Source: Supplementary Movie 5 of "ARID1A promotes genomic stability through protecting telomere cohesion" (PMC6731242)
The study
The authors work with human ovarian clear cell carcinoma cells with or without ARID1A, a subunit of the BAF (SWI/SNF) chromatin-remodelling complex that is often mutated in this cancer. They ask how ARID1A status affects chromosomes during mitosis, and whether STAG1, a subunit of the cohesin complex that holds sister chromatids together, is involved.

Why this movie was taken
It belongs to a set of three. This one shows live RMG1 cells with ARID1A knocked out, made to express GFP-tagged wild-type STAG1; the companion movies show RMG1 cells with STAG1 knocked down, and ARID1A-knockout cells expressing a STAG1 that lacks its nuclear localization sequence. DNA is stained with SiR-DNA (red in the frames). The methods also mention a tubulin-GFP label, but no green channel appears in the two frames seen. Single panel, wide-field fluorescence microscope, 20× objective, 37 °C, 5% CO2. Cells were filmed for 24 h and the movie was then edited; frame interval and scale are not given, and no clock or scale bar is visible.

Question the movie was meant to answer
How do the chromosomes of ARID1A-knockout cells behave through mitosis when wild-type STAG1 is expressed?

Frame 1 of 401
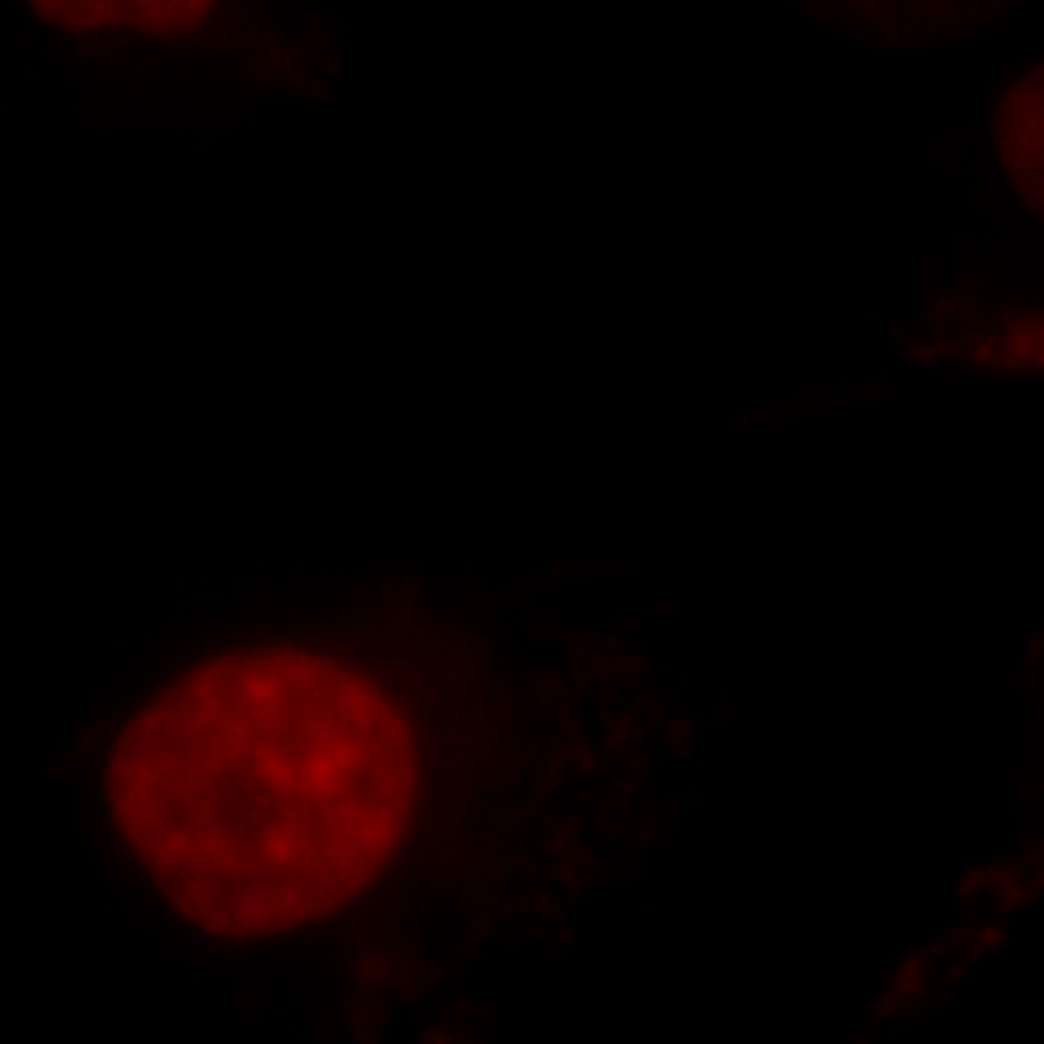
The central cell is in interphase, before any visible sign of mitosis: its single large, rounded nucleus has a smooth boundary, and SiR-DNA shows chromatin spread throughout it, with denser patches that are probably heterochromatin and darker areas that may be nucleoli. No separate condensed chromosomes are visible. It could be in G2, but DNA staining in one frame cannot establish that. Parts of neighbouring nuclei lie at the field's edges, and the weak, grainy signal outside the nuclei is probably cytoplasmic dye, perhaps in organelles.

In dividing human cells, cohesin rings (SMC1, SMC3 and RAD21, with STAG1 or STAG2) hold replicated sister chromatids together from S phase. Most arm cohesin leaves in prophase; separase cuts the remainder at anaphase, once the chromosomes are attached to the spindle. In other human cells, STAG1 is especially important for cohesion at telomeres, where poor cohesion or incomplete resolution can disturb segregation.

These cells lack ARID1A, and added wild-type STAG1 tests whether supplying this cohesin subunit changes their mitosis. Useful readouts will be alignment, the timing of anaphase, and any lagging chromosomes, bridges or micronuclei. GFP-STAG1 itself is not visible here, so its level and location in this cell cannot be judged.

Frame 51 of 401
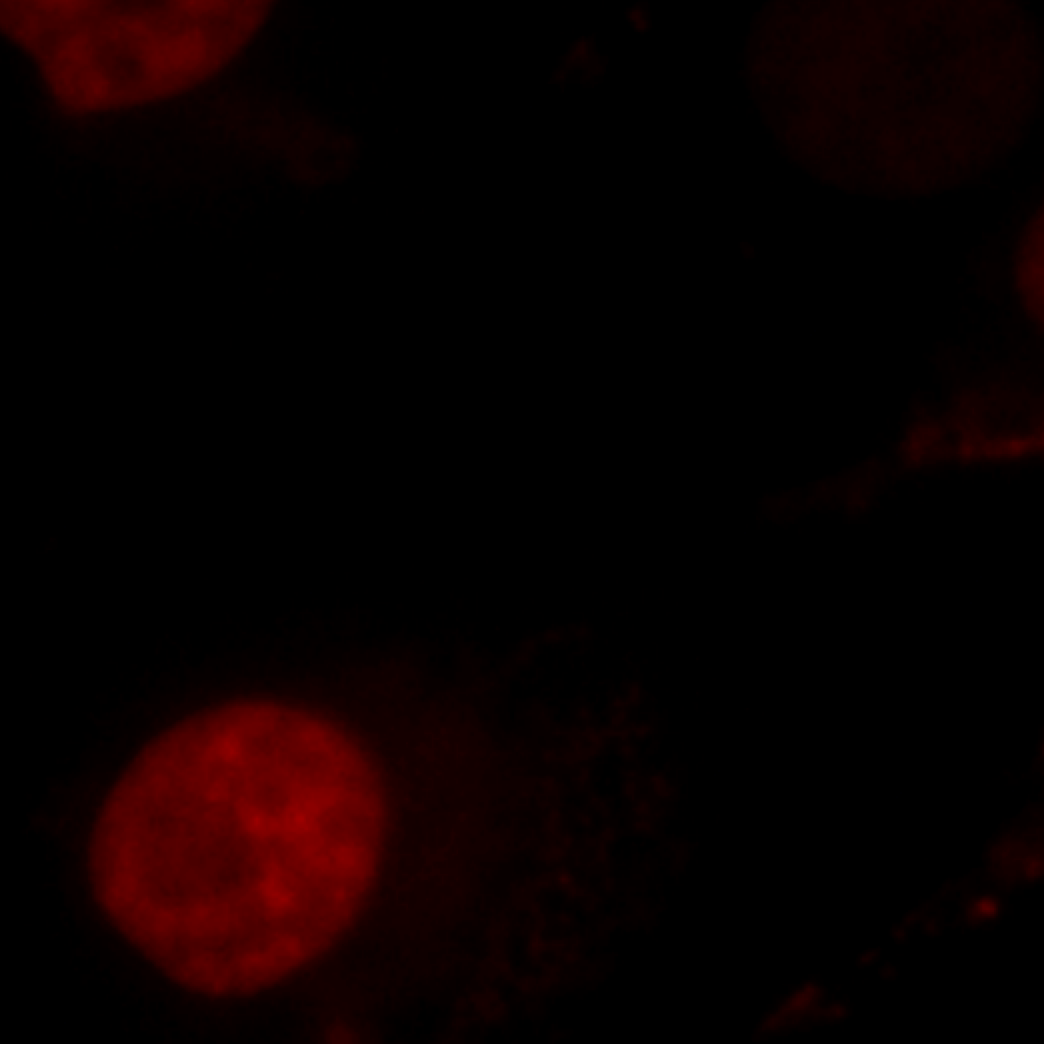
The cell is still in interphase: its nucleus keeps a smooth boundary and nearly the same size, and SiR-DNA shows no threads or steady compaction that would mark prophase. Any STAG1-containing cohesin is therefore still working in an intact nucleus, and this interval says nothing yet about segregation.

The nucleus appears to turn, however. Its dense chromatin patches roughly keep their arrangement while swinging one way, then back and past their starting angle, and finally returning close to it. The speckled cytoplasm stays on the same side, so the nucleus is probably rotating within the cell. In other cultured cells, dynein on microtubules and actin flow turn nuclei through LINC complexes in the envelope; those forces may act here too. Slight changes in outline fit the same pull. Most of the displacement is shared with neighbouring nuclei, so it is not evidence of migration.

The broader chromatin-poor area now seen could be a nucleolus turned into view, rather than chromatin reorganizing.

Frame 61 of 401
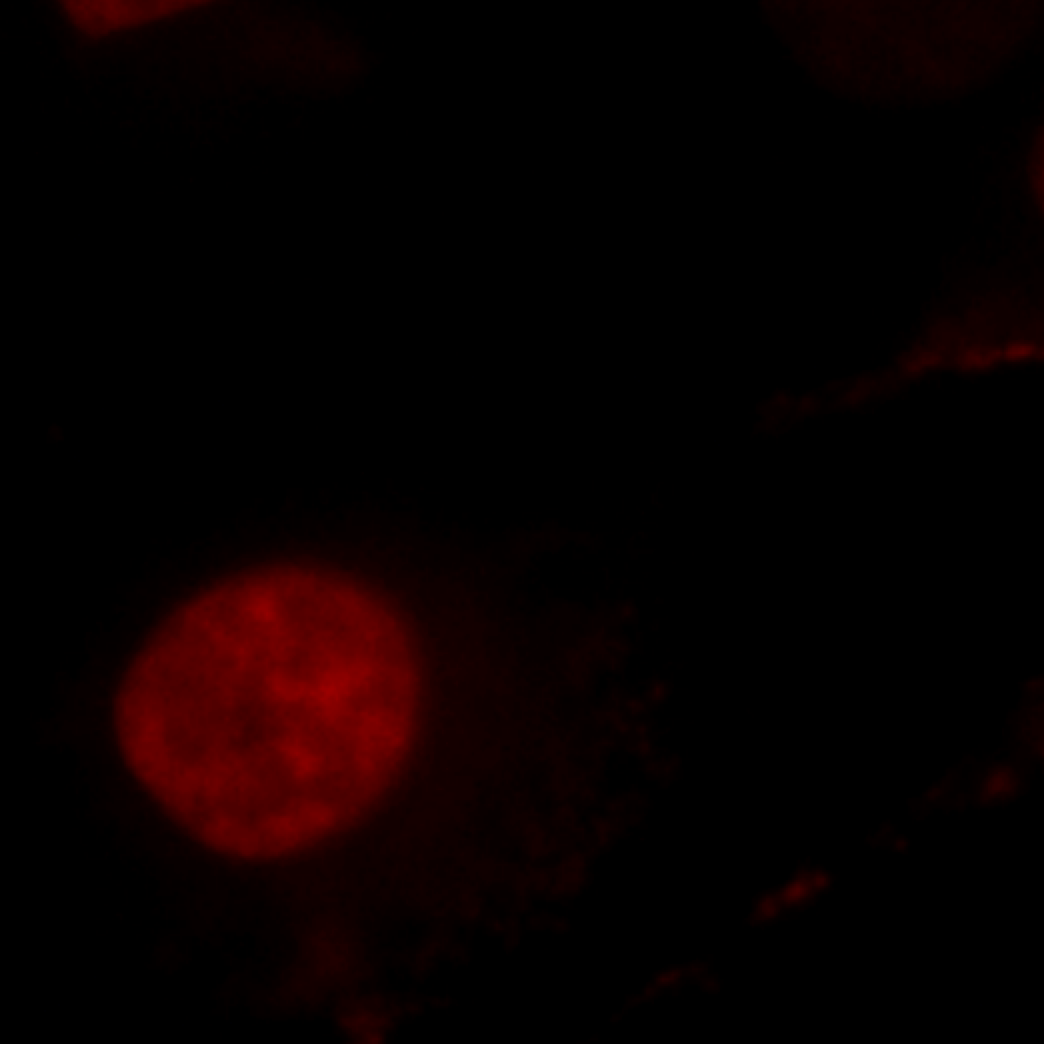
The cell remains in interphase. Its nucleus keeps a smooth boundary and almost the same size, and SiR-DNA shows no threads or progressive compaction, so prophase has not visibly begun and the effect of STAG1 on segregation is still untested.

The turning described earlier has nearly stopped: the main dense chromatin patches hold their arrangement and angle to within a few degrees. That stability also suggests that large chromatin domains are not reorganizing. The broad chromatin-poor area is less distinct, probably because the nucleus tilted or the focus shifted, and its identity as a nucleolus remains uncertain.

Most of the displacement is again shared with the neighbours, but this nucleus moves somewhat farther than they do and ends slightly closer to its speckled cytoplasm. It may be shifting within the cell, with microtubule motors or actomyosin pulling on its envelope as possible causes. The cell edge is not visible, so movement of the whole cell cannot be excluded.

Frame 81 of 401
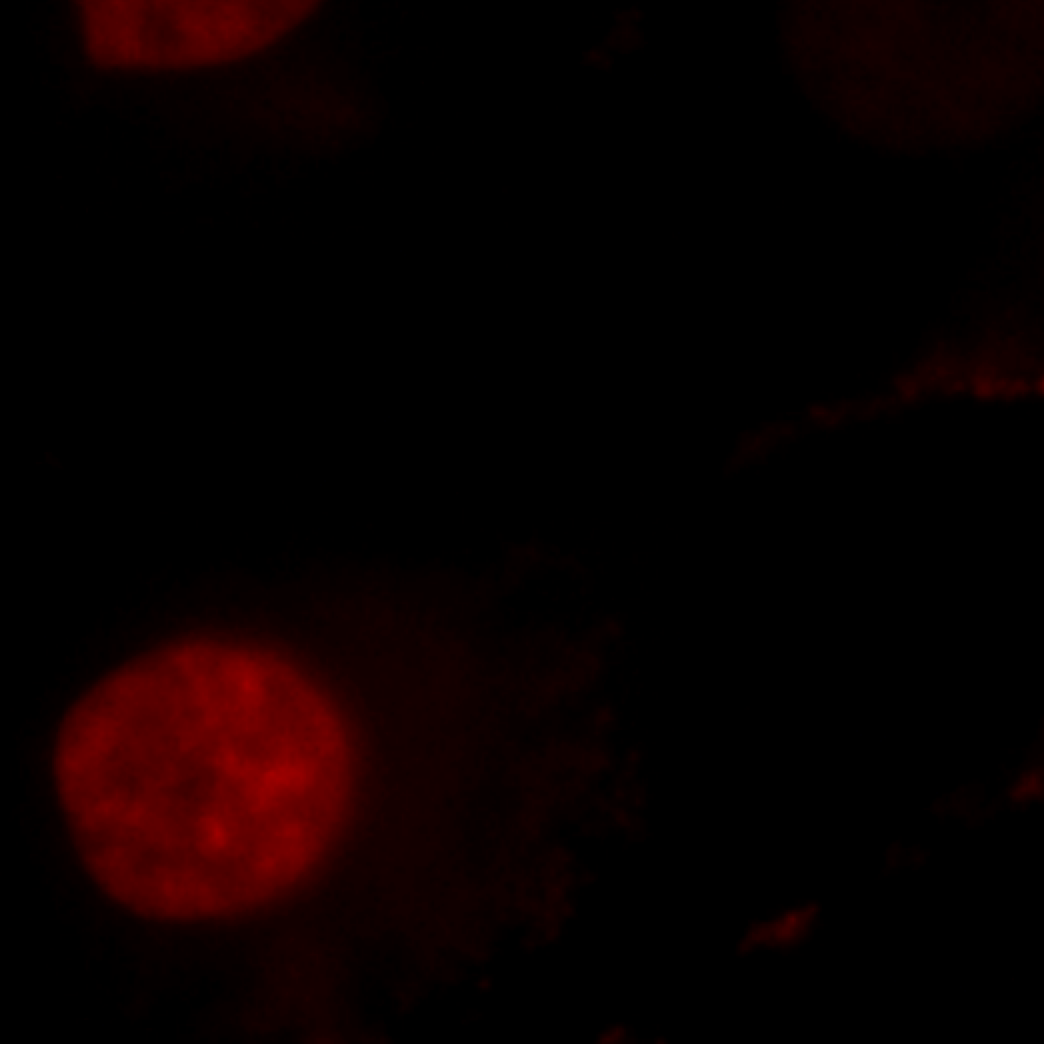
The nucleus has started turning again while the cell remains in interphase. Its main dense chromatin patches swing together by roughly 20°, all in the same direction, while largely keeping their spacing, as a whole nucleus would under torque from the cytoskeleton. The near-stop noted earlier was therefore only a pause.

The nucleus also moves away from its speckled cytoplasm, widening the gap over both halves of the interval and reversing the small approach reported before. Because this exceeds the displacement shared with the neighbours, the nucleus is probably being repositioned inside the cell, perhaps by an imbalance between microtubule motors and actomyosin. Without a visible cell edge, whole-cell movement could still contribute.

The nuclear outline becomes rounder and perhaps slightly smaller, which may reflect changing cytoskeletal tension or tilt. One patch looks more compact, but focus varies and SiR-DNA shows no chromosome threads, so there is no clear prophase and STAG1's effect on segregation remains untested.

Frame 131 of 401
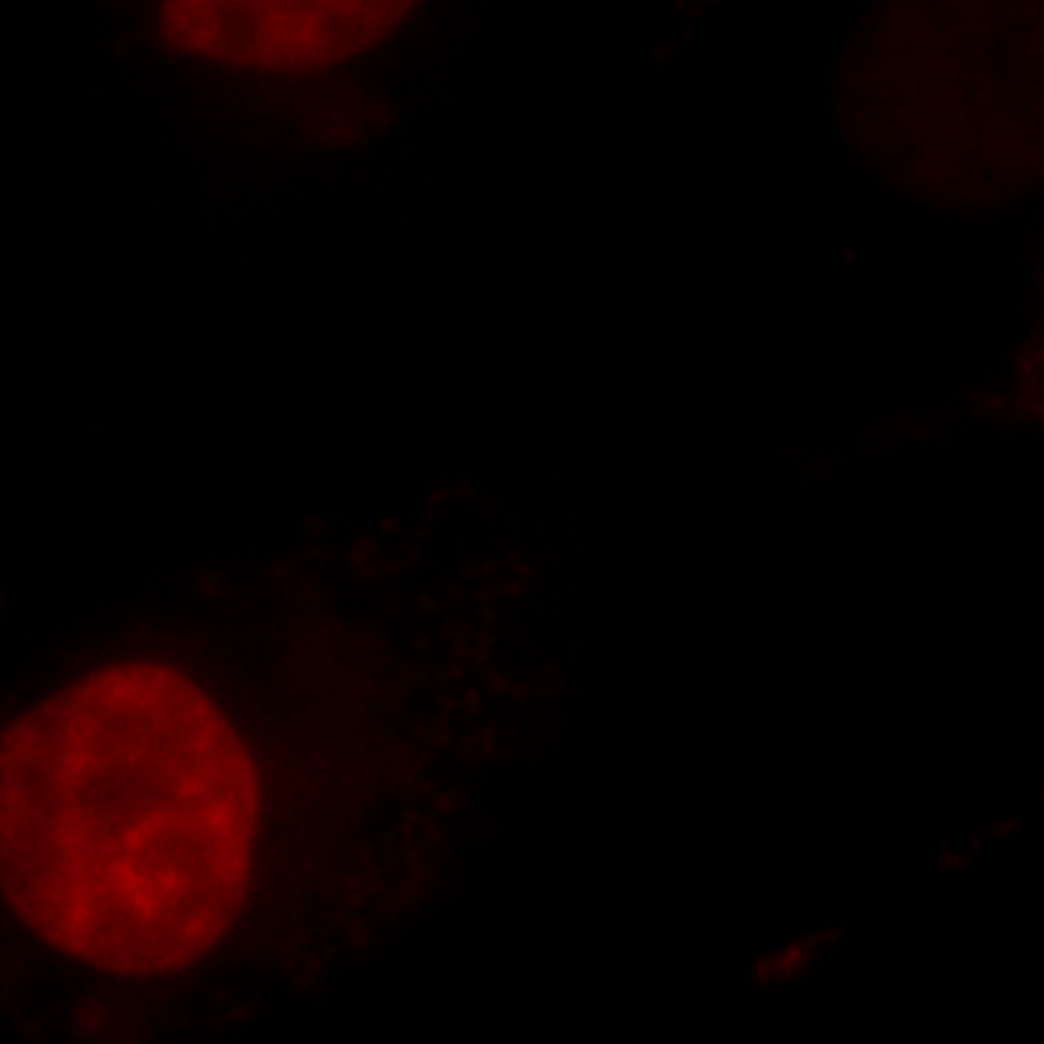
The cell now appears to be migrating as a whole while still in interphase. Its nucleus moves away from the neighbouring nuclei by more than their shared drift explains, and the speckled cytoplasm travels with it, so the gap between them is nearly unchanged. The earlier separation may therefore have been the nucleus moving ahead before the cell's rear caught up, rather than lasting repositioning inside the cell. In other cultured cells, actomyosin contraction and adhesion turnover drive such movement.

The nucleus also keeps turning inside the moving cell. It rocks by 10–15° one way and the other, turns about 20° further midway, and near the end swings by roughly 50° in a single step. The dense chromatin patches mostly keep their arrangement until that last swing, when the nucleus lengthens, one side flattens and the pattern changes, consistent with cytoskeletal force turning and deforming it. Tilt or focus could contribute, especially as the cytoplasmic granules also sharpen. SiR-DNA shows no condensed threads, and where visible the nuclear boundary is still smooth, so prophase has not clearly begun and STAG1's effect on segregation remains untested.

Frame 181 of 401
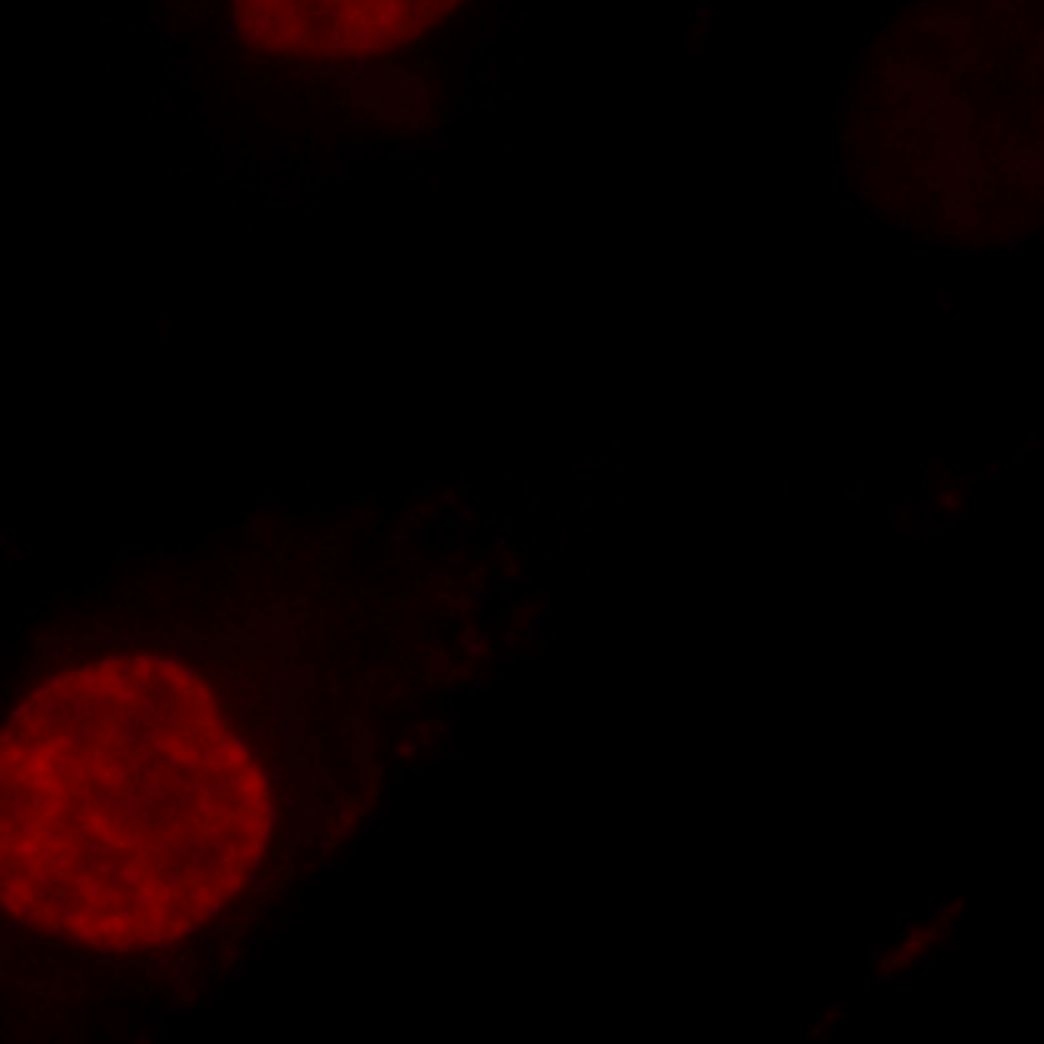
The cell is probably leaving G2 for early prophase. Its broad chromatin patches give way to smaller, sharper clumps and short strands, many lining the nuclear edge, and the pattern becomes progressively finer over the second half of the interval. Sharper focus could exaggerate this, but the steady trend favours real condensation. In other human cells, CDK1 and condensin II start compaction inside the intact envelope while PLK1 and WAPL begin releasing arm cohesin; any such STAG1-cohesin release is not visible here.

The envelope still appears intact, but late in the interval it becomes indented on the side facing the speckled cytoplasm. In prophase elsewhere, dynein on centrosomal microtubules dents the envelope at such sites, although ordinary interphase tension could also do this. The granular cytoplasm seems to draw in closer to the nucleus, perhaps as adhesions loosen before rounding. Complete chromosome threads or envelope breakdown would confirm mitotic entry; neither is visible yet.

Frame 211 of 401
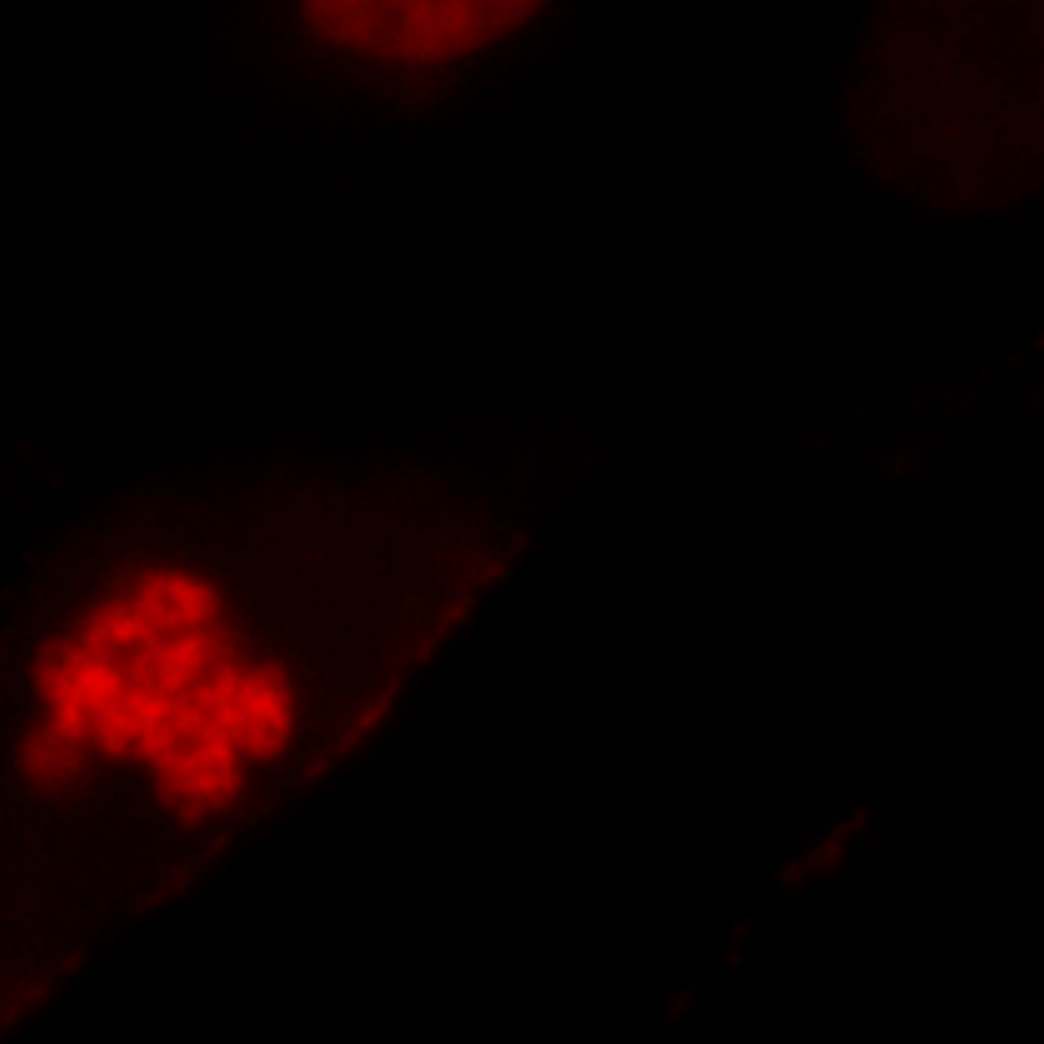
The cell completes prophase and enters prometaphase, confirming the mitotic entry suspected earlier. First, condensing chromatin gathers into beads and short strands along the nuclear envelope while the interior clears. The dent facing the granular cytoplasm then deepens into a cleft, and a second forms on roughly the opposite side. Paired, deepening clefts favour dynein pulling the envelope toward two separated centrosomes over ordinary interphase tension, although no centrosomes are labelled.

In the last third, the smooth boundary disappears and the SiR-DNA signal contracts into a brighter, lobed cluster of thick chromosomes, so the envelope has almost certainly broken down. Spindle microtubules are probably now capturing kinetochores and drawing chromosomes inward; hollows remaining near the former clefts may mark the poles. A blurred mass on one side could be chromosomes not yet gathered, or simply out of focus.

Any arm-cohesin release remains invisible, and no metaphase plate has formed, so STAG1's effect on alignment and segregation is still to be seen.

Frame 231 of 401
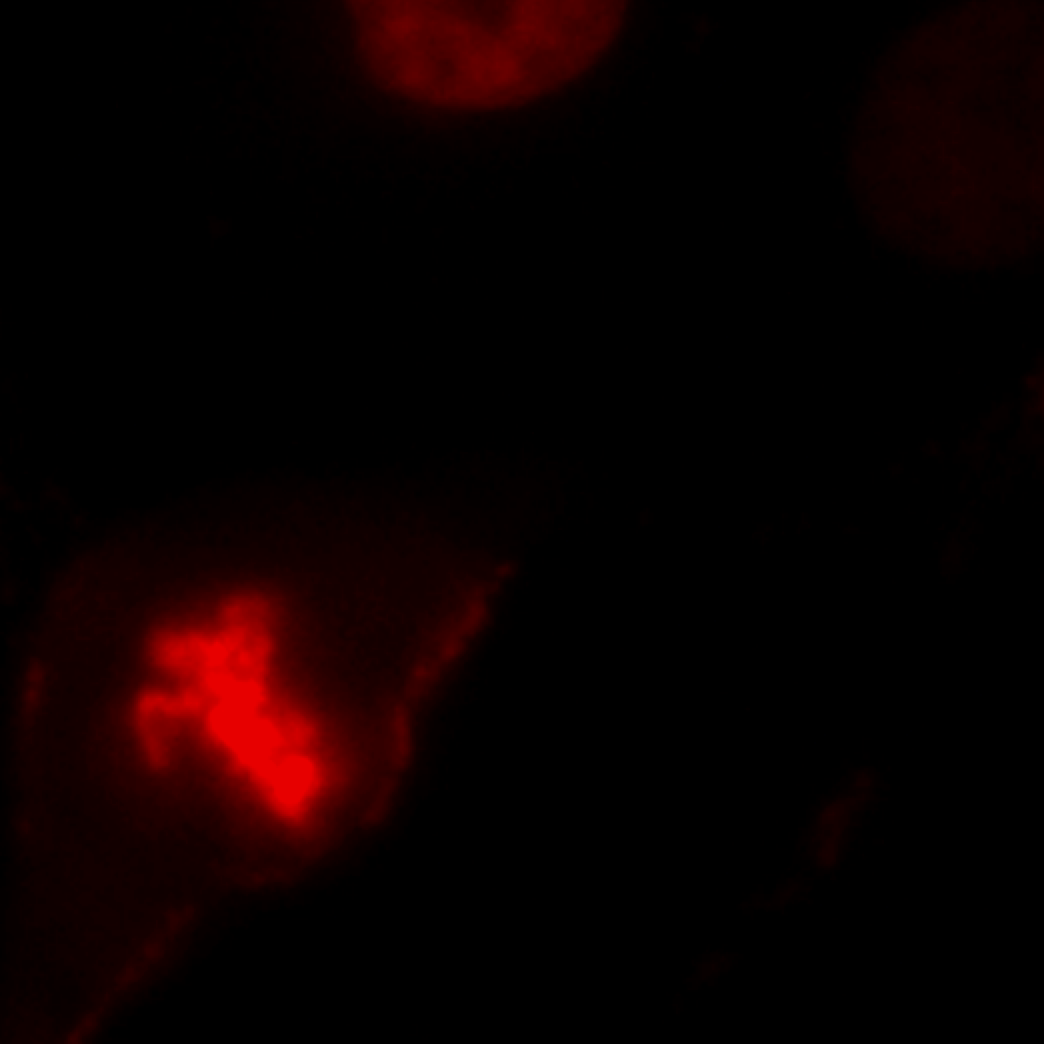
The chromosomes are congressing, and the cell moves from early to late prometaphase. The lobed cluster first narrows into a four-armed figure with deepened hollows on opposite sides. Most arms then fold into a dense bar lying across the line between those hollows. This arrangement strengthens the idea that the hollows mark spindle poles, with kinetochores captured by microtubules and motors such as CENP-E helping to bring chromosomes to the equator. SiR-DNA brightens in the bar but not in the neighbouring nuclei, as expected from tighter packing and a plate turning edge-on.

Alignment is uneven. One polar side has largely cleared, while on the other a hooked strand and a broader lobe still project. The blurred mass noted earlier joins this side, so it was probably late-gathering chromosomes. Such stragglers are normal at this stage and do not yet indicate a STAG1 effect.

The cell margin also bulges beside the chromosomes, consistent with partial mitotic rounding. No sister separation is visible.

